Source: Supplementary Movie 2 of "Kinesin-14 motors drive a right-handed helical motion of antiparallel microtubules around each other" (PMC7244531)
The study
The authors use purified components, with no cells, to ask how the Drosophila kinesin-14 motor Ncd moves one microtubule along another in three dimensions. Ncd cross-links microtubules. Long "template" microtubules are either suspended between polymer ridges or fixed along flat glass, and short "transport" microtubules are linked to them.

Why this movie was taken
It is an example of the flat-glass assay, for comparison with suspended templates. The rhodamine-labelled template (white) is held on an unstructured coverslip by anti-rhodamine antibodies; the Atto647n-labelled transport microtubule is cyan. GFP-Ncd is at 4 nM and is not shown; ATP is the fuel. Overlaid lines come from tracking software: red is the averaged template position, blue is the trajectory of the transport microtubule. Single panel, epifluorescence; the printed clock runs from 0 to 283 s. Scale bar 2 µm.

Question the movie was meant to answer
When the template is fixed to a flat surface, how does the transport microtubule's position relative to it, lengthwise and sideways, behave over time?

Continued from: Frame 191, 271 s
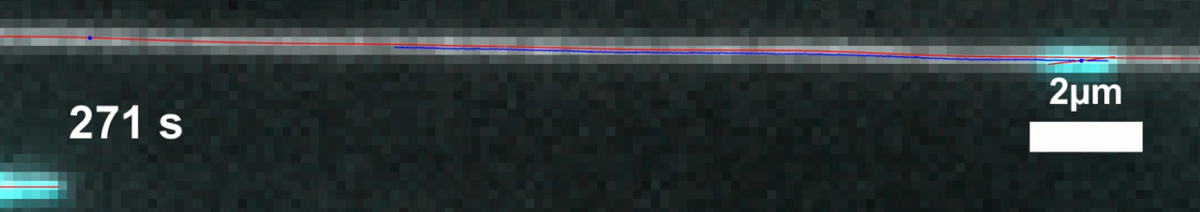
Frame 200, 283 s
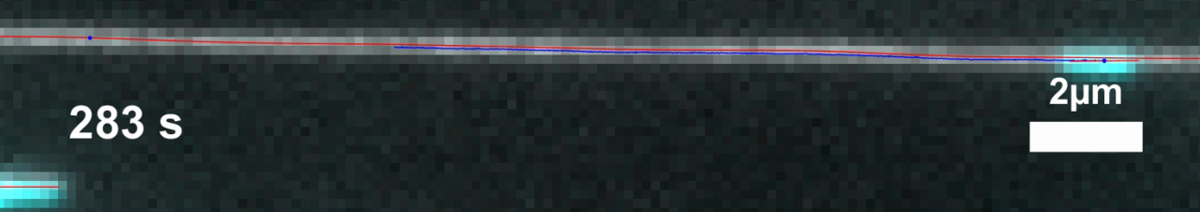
Ncd slides the tracked microtubule more slowly in this last stretch, about 0.4 µm in 12 s or 32–34 nm/s, without a stop or reversal. The same slowing near 200 s recovered, so a local obstacle or a passing loss of grip is again possible, but the movie ends before showing whether it is temporary. Fading ATP therefore cannot be excluded for this final interval.

Over the whole run, the motor team carries it 12.8 µm at a mean of 45 nm/s. It stays about 50 nm to one side of the template axis, with no crossing. In the companion movie of a suspended template (Supplementary Movie 1), the tracked path swings about 60 nm to either side every 1.3 µm or so, then runs flat to one side for several micrometres near the supporting ridge before the swings resume. The flat path here therefore fits a surface barrier to orbiting. If Ncd's sideways stepping has a consistent direction, it would probably press the microtubule against the glass on one flank, giving a steady offset. Channel misalignment could still mimic the offset itself, but not the absence of swings.

The folded-back microtubule has not moved for about 170 s, still consistent with parallel locking or glass attachment.

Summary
Ncd cross-links two microtubules: its ATP-independent tail holds one while its heads step toward the minus end of the other. Because single dimers are not processive, sustained sliding probably needs a team in the overlap. Such a team carries the tracked transport microtubule continuously from 0 to 283 s, about 12.8 µm at a mean of 45 nm/s, with modest slowing near 165–171 s, near 200 s and after 271 s. It stays parallel to the fixed template, probably as an antiparallel pair.

A second transport microtubule enters at about 17–21 s and passes its template's end from about 40 s, still sliding at about 50 nm/s as its overlap shrinks. As overlap runs out (73–74 s), it begins to pivot at the template tip, still tethered by its trailing end. Its swings reverse until about 107 s, fitting thermal motion. By 108 s it has folded back over the template, and its visible half then stays aligned and stationary to the end. Motors may have re-bound it along its length, now in the opposite relative polarity.

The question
Lengthwise, the transport microtubule's position advances almost linearly with time, without a visible stop or reversal; 0, 83, 147 and 283 s show the progress. Sideways, the tracked path stays about 50 nm to one side of the template axis, with no repeated swings between sides. On a suspended template in the companion movie (Supplementary Movie 1), the path swings about 60 nm to either side every 1.3 µm or so; at that pitch, nine or ten turns would have fitted here. The movie therefore answers clearly that forward sliding persists without detectable orbiting, and the comparison supports the glass as the barrier.

It answers only partly for the offset itself. The displayed transport signal drifts slowly across the template, with one jump of about 0.2 µm at 83 s, and the folded-back microtubule later drifts in a broadly similar way, so these are registration shifts and the offset rests on the tracking. The template is shown as one unchanging picture, so its own stability cannot be checked. Height and spinning about the microtubule's own axis are not measured.

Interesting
1. Ncd retains the second microtubule at its template's end through nearly any angle (74–107 s). A few motors may persist at minus ends, as would help pole focusing. I am confident of the tether, but not of motor number or polarity. Image GFP-Ncd with polarity-marked microtubules, and count motors by photobleaching.

2. After folding back, that microtubule stops for about 170 s (147 and 283 s). Reversed polarity could make opposing motors lock the pair, as earlier work found parallel pairs statically cross-linked by Ncd (PMC5992172). The stop is clear at its visible end, but the cause is only moderately supported, because glass attachment would look the same. Repeat on suspended templates with polarity marks, and test whether the pair can still be pulled or washed apart.

3. The tracked microtubule's speed varies, near 35 nm/s around 200 s and then about 51 nm/s. The variation exceeds tracking error, so I am fairly confident it is real, but not of its cause. Antibodies, lattice defects or tail slippage could contribute; motor number is less likely, because Ncd sliding speed did not depend on it in earlier work (PMC5992172), and the second microtubule held its speed as its overlap shrank. Compare GFP-Ncd intensity with speed, and check whether successive microtubules slow at the same template sites.

